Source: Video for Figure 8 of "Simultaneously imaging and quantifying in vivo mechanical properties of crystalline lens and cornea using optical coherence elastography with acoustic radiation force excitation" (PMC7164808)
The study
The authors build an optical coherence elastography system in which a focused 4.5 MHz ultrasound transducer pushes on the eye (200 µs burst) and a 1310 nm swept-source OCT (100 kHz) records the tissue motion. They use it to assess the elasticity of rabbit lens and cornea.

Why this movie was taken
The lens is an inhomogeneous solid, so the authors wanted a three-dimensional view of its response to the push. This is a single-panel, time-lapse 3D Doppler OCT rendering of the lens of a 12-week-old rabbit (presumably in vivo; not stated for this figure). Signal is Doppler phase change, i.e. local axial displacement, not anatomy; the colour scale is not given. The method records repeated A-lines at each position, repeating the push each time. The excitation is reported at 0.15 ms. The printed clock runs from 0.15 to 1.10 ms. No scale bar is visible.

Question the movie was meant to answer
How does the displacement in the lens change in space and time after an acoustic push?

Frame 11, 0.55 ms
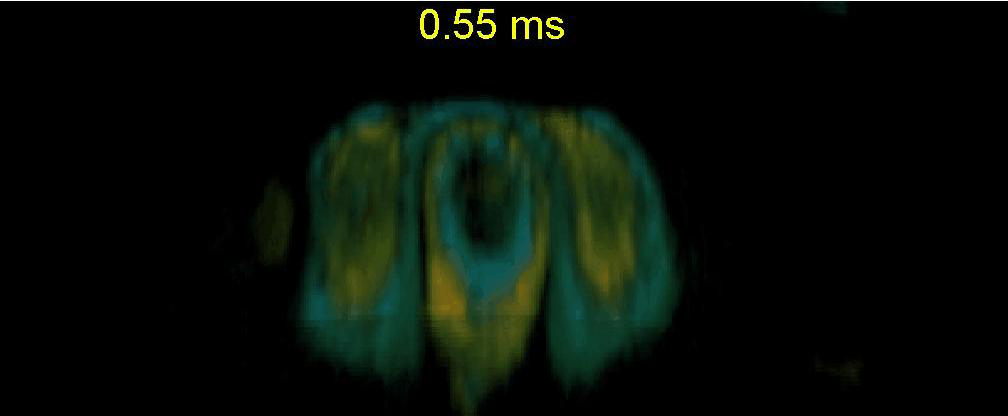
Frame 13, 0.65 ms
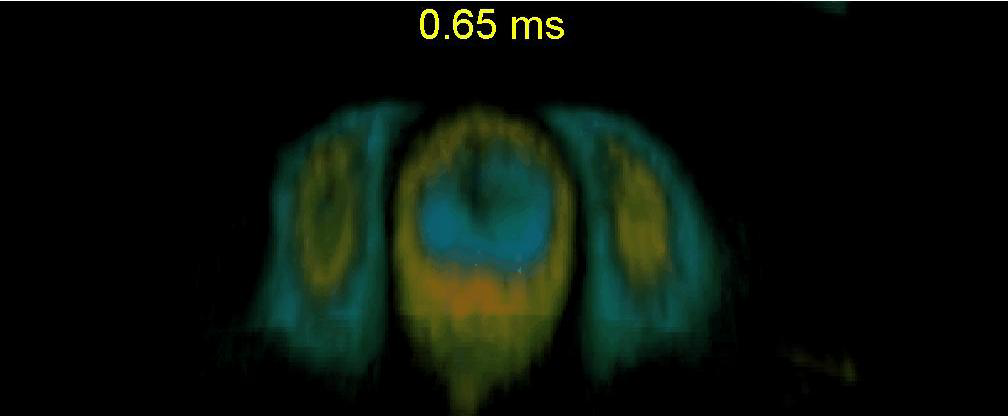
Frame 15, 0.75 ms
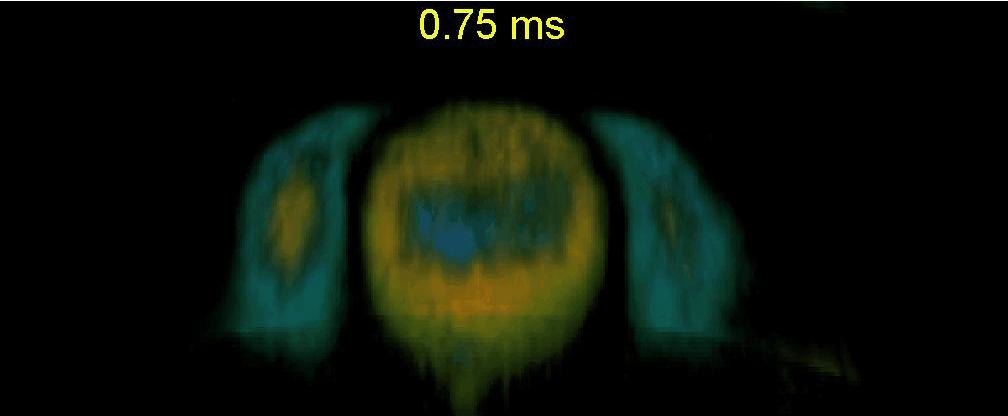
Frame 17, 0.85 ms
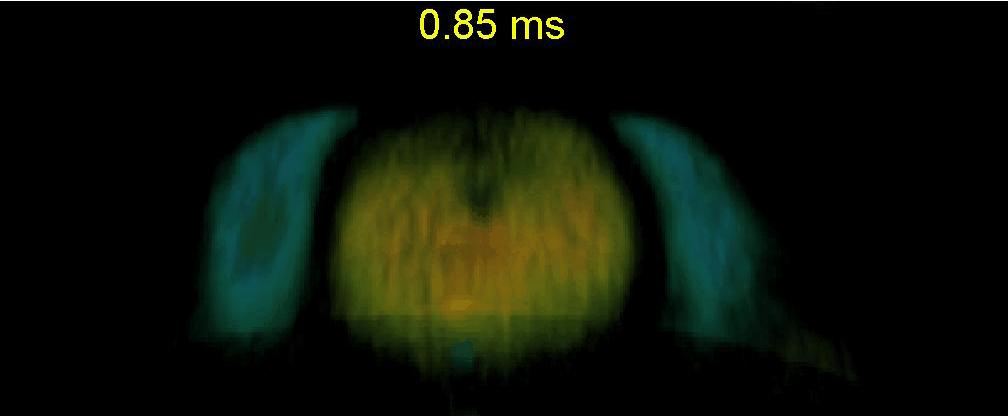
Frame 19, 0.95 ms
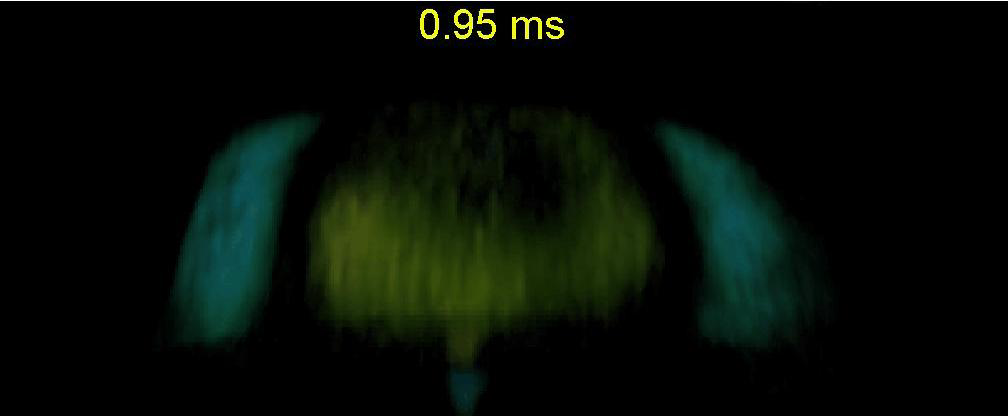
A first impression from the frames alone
The rebound half-cycle dies much faster than the leading half-cycle at the same distance, and dims almost everywhere at once. Seen: the older lobes keep strong, multi-contour signal well out from the axis at 0.55 to 0.70 ms. When the rebound's rims reach a similar distance near 1.05 ms they are only faint patches. Between 0.90 and 1.00 ms the central lobe dims over nearly its whole width, rims included, while the older lobes farther out stay visible. Inference: equal viscous loss per distance should not treat two successive half-cycles so differently. The rebound may be a slower, lower-velocity motion with much of its recovery spread over time. It may be the weak tail expected of a line-like source, or leave the focus slowly creeping back below detection. A late bulk eye motion of opposite sign could also subtract from it. The notes call this damped settling but do not compare the half-cycles at matched distance.

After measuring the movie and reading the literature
Lens rebound is cut short everywhere at once
After an ultrasound tap, the lens's returning motion fades almost simultaneously across its centre instead of travelling outward like the first motion (seen in both movies); in the one movie that also shows the cornea, this happens as the cornea reverses, so shared shaking of the eye may be cancelling it, which is not proven.

What cannot be tested comes first. The movies hold wrapped, blended colour, not raw phase, and the Fig 8 movie has no cornea. Any cause is therefore inferred.

The observation holds. A short ultrasound push launches a wave in the rabbit lens, followed by motion of opposite sign as tissue returns. The older half-cycle shows no loss of displayed signal from 0.3 to 1.4 mm. The rebound falls from about +0.15 at 0.3-0.5 mm to +0.05 at 0.9-1.0 mm and is undetectable by 1.1 mm, on both sides. Within 0.5 mm of the axis it reaches half brightness at 0.90-0.98 ms in three of three depth bands. The slope is 0.04-0.22 ms/mm, against 0.64 for the travelling boundary. Rims linger 0.1-0.15 ms, so "everywhere at once" is approximate. The display hides weak signal, which exaggerates the ending.

The one other movie, from another rabbit and without that cut-off, repeats the simultaneous fading: half-fall is 0.94-0.98 ms at eight of nine positions, though onset is staggered. Printed plots flat-end in Figs 4d, 4e, 5f and 6c, but not clearly in 6a, 6b or 7b, so it is not universal.

A simple elastic or viscoelastic model makes both halves decay similarly and delays the rebound's end by about 0.4-0.65 ms over 0.8 mm. It lacks a lens surface and beam depth profile, so structural causes remain open.

The reader listed late opposite-sign eye motion, and that is the best candidate. In the Fig 5 movie, turning points of lens tissue far from the push follow those of the cornea, 6 of 6 on the left and 5 of 5 on the right, within 0.08 ms. The rebound stops as the cornea reverses. Subtracting corneal motion delays the rebound's end at the edges to 1.08-1.14 ms while the centre stays at 0.94-0.96, as travelling motion would look; but this step is partly circular.

Several measurements go against it. One gain does not fit: 0.157 far left, 0.02-0.06 elsewhere. Zero-lag correlations over the whole response are only 0.25-0.47, and on the right side circular shifts do as well 9-11% of the time. In Fig 7 at 20 mmHg the cornea rings without a clear flat lens ending. I put it at 0.5 as main cause.

The paper plots the pattern but, in the passages read, does not discuss it. The nearest opened paper, PMC5071855, shows push and recovery vibrations both travelling outward in phantoms. Bulk motion in elastography is already known, so this is a new case of a known kind. The deciding test is raw phase from cornea and lens together, with the shared part measured and removed.

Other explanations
1. Viscous damping alone (0.1). For: porcine lens has viscosity 0.89 Pa s (PMC10034121). Against: my simplified axisymmetric Kelvin-Voigt model gives similar decay of both half-cycles from 0.4 to 1.0 mm (L1 to 0.37-0.65, L2 to 0.40-0.61) and half-fall delayed by 0.38-0.65 ms from 0 to 0.8 mm. It has no lens surface or capsule.
2. Weak tail of a line-like source (0.05). Elastic case of the same model: rebound 0.65 of the leading half on axis, 0.53-0.57 at 0.4-1.0 mm; does not vanish.
3. Lens geometry or structure absent from my model: beam depth profile, Rayleigh/capsule waves, stiffness gradient (0.22). Untested. For: fade is more synchronous deeper (0.04 against 0.22 ms/mm), and low central gain leaves room for it.
4. Slow creep below detection (0.05). Untestable from this colour display; may coexist.
5. Rendering threshold as main cause (0.05). Contributes to Fig 8. Against: Fig 5 has no opacity cut-off and repeats the fading.
6. Optical crosstalk from corneal motion (0.03). Expected small because PBS and aqueous have nearly equal index (established knowledge); not tested directly.

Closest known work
Nearest: PMC5071855 (opened by keyword), ARF-OCE in phantoms: two opposite vibrations, one from the push and one from elastic recovery, both travel outward. Same: two half-cycles. Left as new: in the lens, the recovery half fades near-simultaneously, with timing linked to the cornea in one movie.
PMC10034121 (opened by keyword): attenuation and viscosity of isolated porcine lens waves; no half-cycle comparison.
PMC10488803 (opened by keyword): slower recovery with higher viscosity, simulation and phantom.
PMC12395863 (opened, no keyword match): ARF safety in rabbit lens.
Abstract only: PMC10494982 (reverberant OCE of the globe), PMC10883076 (bulk motion in skin OCE). Six searches, open PMC only.

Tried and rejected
First null finder picked wrap contours; replaced by inward tracking. One script failed. Uniform addition of corneal motion was tested after first filing: edges become staggered as predicted, but one gain does not fit all positions (0.157 far left, 0.02-0.06 elsewhere), so rigid shared motion is rejected; the shared part also weakens with depth (far left -26 at surface to -5 deep). Unwrapping and integration to displacement not possible from the colours.

